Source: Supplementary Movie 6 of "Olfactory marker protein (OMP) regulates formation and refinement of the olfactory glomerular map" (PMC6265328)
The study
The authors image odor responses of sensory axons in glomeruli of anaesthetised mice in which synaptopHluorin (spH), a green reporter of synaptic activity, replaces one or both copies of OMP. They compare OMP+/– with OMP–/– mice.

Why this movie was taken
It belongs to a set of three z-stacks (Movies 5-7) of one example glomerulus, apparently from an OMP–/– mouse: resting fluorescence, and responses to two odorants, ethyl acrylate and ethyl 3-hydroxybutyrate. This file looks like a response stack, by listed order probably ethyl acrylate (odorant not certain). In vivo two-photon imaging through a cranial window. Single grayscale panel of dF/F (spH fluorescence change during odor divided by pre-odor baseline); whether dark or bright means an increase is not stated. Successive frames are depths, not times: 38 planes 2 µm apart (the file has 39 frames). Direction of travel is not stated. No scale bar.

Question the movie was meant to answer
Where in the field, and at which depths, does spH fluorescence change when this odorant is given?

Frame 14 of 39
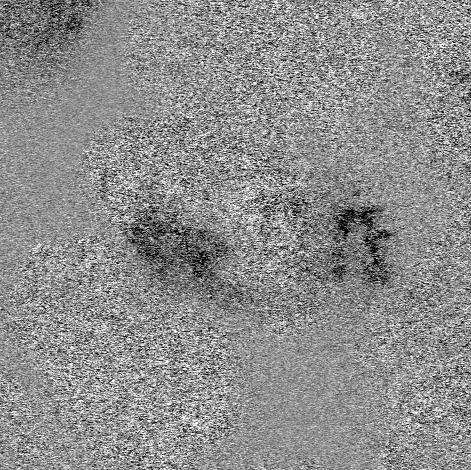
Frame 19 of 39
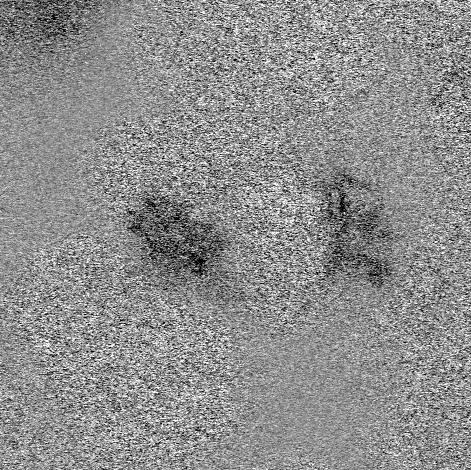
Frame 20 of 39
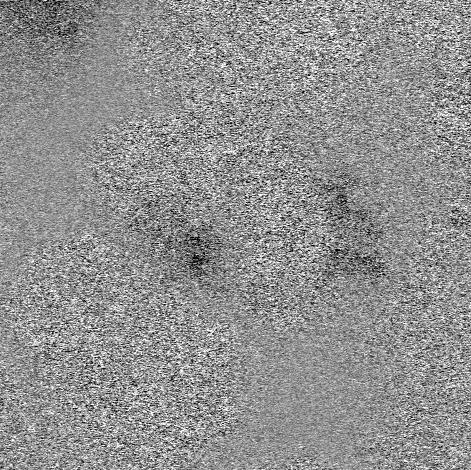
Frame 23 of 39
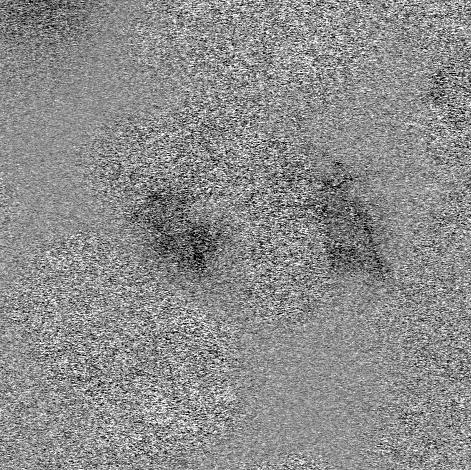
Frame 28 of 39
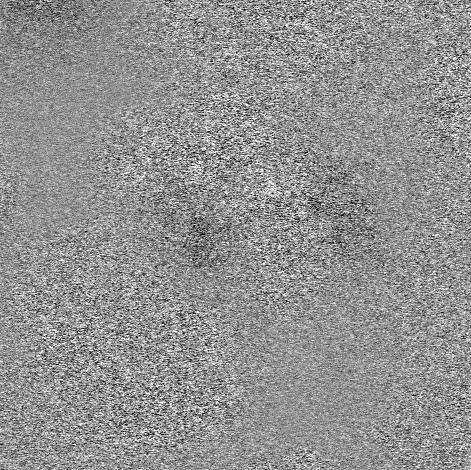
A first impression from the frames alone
Two groups of terminals with matching responses flank an spH-rich sector that is silent to this odorant. Frames: from 14 to 27 two compact groups change strongly while the grainy tissue between them changes little. Companion stacks (earlier notes): this sector is at least as rich in spH at rest and releases to the other odorant, so it is neither empty nor unhealthy. Known: a glomerulus normally receives axons of one odorant receptor and should respond as one unit. Inference: axons with two receptors share this neuropil, possibly through faulty axon sorting in an OMP-/- mouse. Touching neighbouring glomeruli are the main alternative, and this movie alone cannot attribute the split to OMP.

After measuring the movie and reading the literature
One glomerulus, two odours, separate neighbouring patches
In one example glomerulus, reported from mice lacking OMP, one odour activates two patches at opposite sides while a second odour activates the tissue between and above them, a result the authors themselves show and explain by axons with different odorant receptors sharing the glomerulus.

A mouse glomerulus normally collects axons carrying one odorant receptor and should respond as a unit. The first reader saw two patches responding to an odour on either side of a quiet, spH-rich sector, and proposed that axons with two receptors share the structure. The pattern is real, and both it and the explanation are the authors' own.

What cannot be tested comes first. No stained border cells, receptor labels or concentration series exist for this glomerulus, and no OMP+/- movie is supplied. Receptor identity, and OMP loss as the cause of this split, are therefore inferred.

What is seen is clear. In 14 of 14 planes both patches respond to this odour more than twice as strongly as the sector, in 14 of 14 the order reverses with the second odour, and in 14 of 14 the sector is the brighter at rest. On planes not used to draw the regions the changes are 37, 35 and 7 grey levels, against 0 in an unresponsive neighbour. The stacks align within 0.1 pixel, and the two odours' areas overlap less than chance at every threshold. Missing reporter or poor health would not reverse with the odour.

Several measurements limit the description. The sector is above the neighbour in every plane, but its signal falls with distance from the patches much as it does outside them, so spread light explains much of it and a small true response remains possible. The patches are two only in some planes: they form one band at the shallow end, and at low thresholds they touch in 1 or 2 of the 14 planes. They rise and fall together, but planes share amplitude.

The serious rival is touching glomeruli. The far patch looks partly set apart, and the authors show that one response type can span adjacent glomeruli. Against it, fluorescence between patches stays above the dark voids, and the patches join superficially. By the paper's rule of contiguous fluorescence this is one glomerulus, but the rival is not excluded.

Supplementary Figure 2 shows these stacks and names two ethyl acrylate microdomains and a distinct one for ethyl 3-hydroxybutyrate; it also shows that dark here means an increase. The paper reports mixed glomeruli in 24.7% of OMP-/- and 4.8% of OMP+/-, with tagged axons only partly filling glomeruli. Mixed glomeruli also occur with OMP present. Nothing of weight remains new: only the measured shape of the junction, in one glomerulus.

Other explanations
1. Touching neighbouring glomeruli, about 17%, strongest for the far patch. For: it looks partly set apart in Movie 5 and fluorescence dips to about 60-80 at its edge; Supplementary Figs 1 and 3 show that one odour class often spans adjacent glomeruli. Against: dips stay above void (37-41) and match the far patch itself; the two patches join at shallow planes. The deciding test, stained border cells or mitral tufts, cannot be run here. 2. Same receptor, unequal spH or health, about 1%: sector is brighter at rest and responds to the other odour in 14 of 14 planes. 3. Motion, misalignment or display, about 1%; motion-like ripple in frames 1 and 11 does not follow the patches. 4. Odour concentration or threshold differences, about 1%: maps are opposite rather than nested, but no concentration series was available.

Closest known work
PMC6265328 (opened; source): same glomerulus, odours and conclusion. Left over: numbers for overlap and for where the two ethyl acrylate patches join, both visible in Supplementary Fig. 2. PMC3632605 (opened; part of Results read; keyword search no match): same OMP-spH line; whole-glomerulus counts, and 45% of OMP-/- vs 26% of OMP-/+ glomeruli of low odour selectivity at the highest concentration; no patches within a glomerulus in the part read. PMC3269394 (abstract, plus keyword search with no match): BACE1 loss and axon mistargeting, different gene. PMC2645502 (abstract only): mixed innervation of necklace glomeruli, different subsystem.

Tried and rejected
Duplicates, drift, clipping: no problem. Sector poor in spH: rejected, 14 of 14 planes. My earlier reading that the sector itself responds weakly: weakened, since similar falling signal appears outside the patches. My earlier statement that the groups are separate at every threshold in frames 14-27: true only after smoothing across planes; unsmoothed, frame 14 joins at 15 and frames 14 and 17 at 12. Dark void between sector and patches: not found, only dips. Near/far co-variation as proof of one receptor: weak.

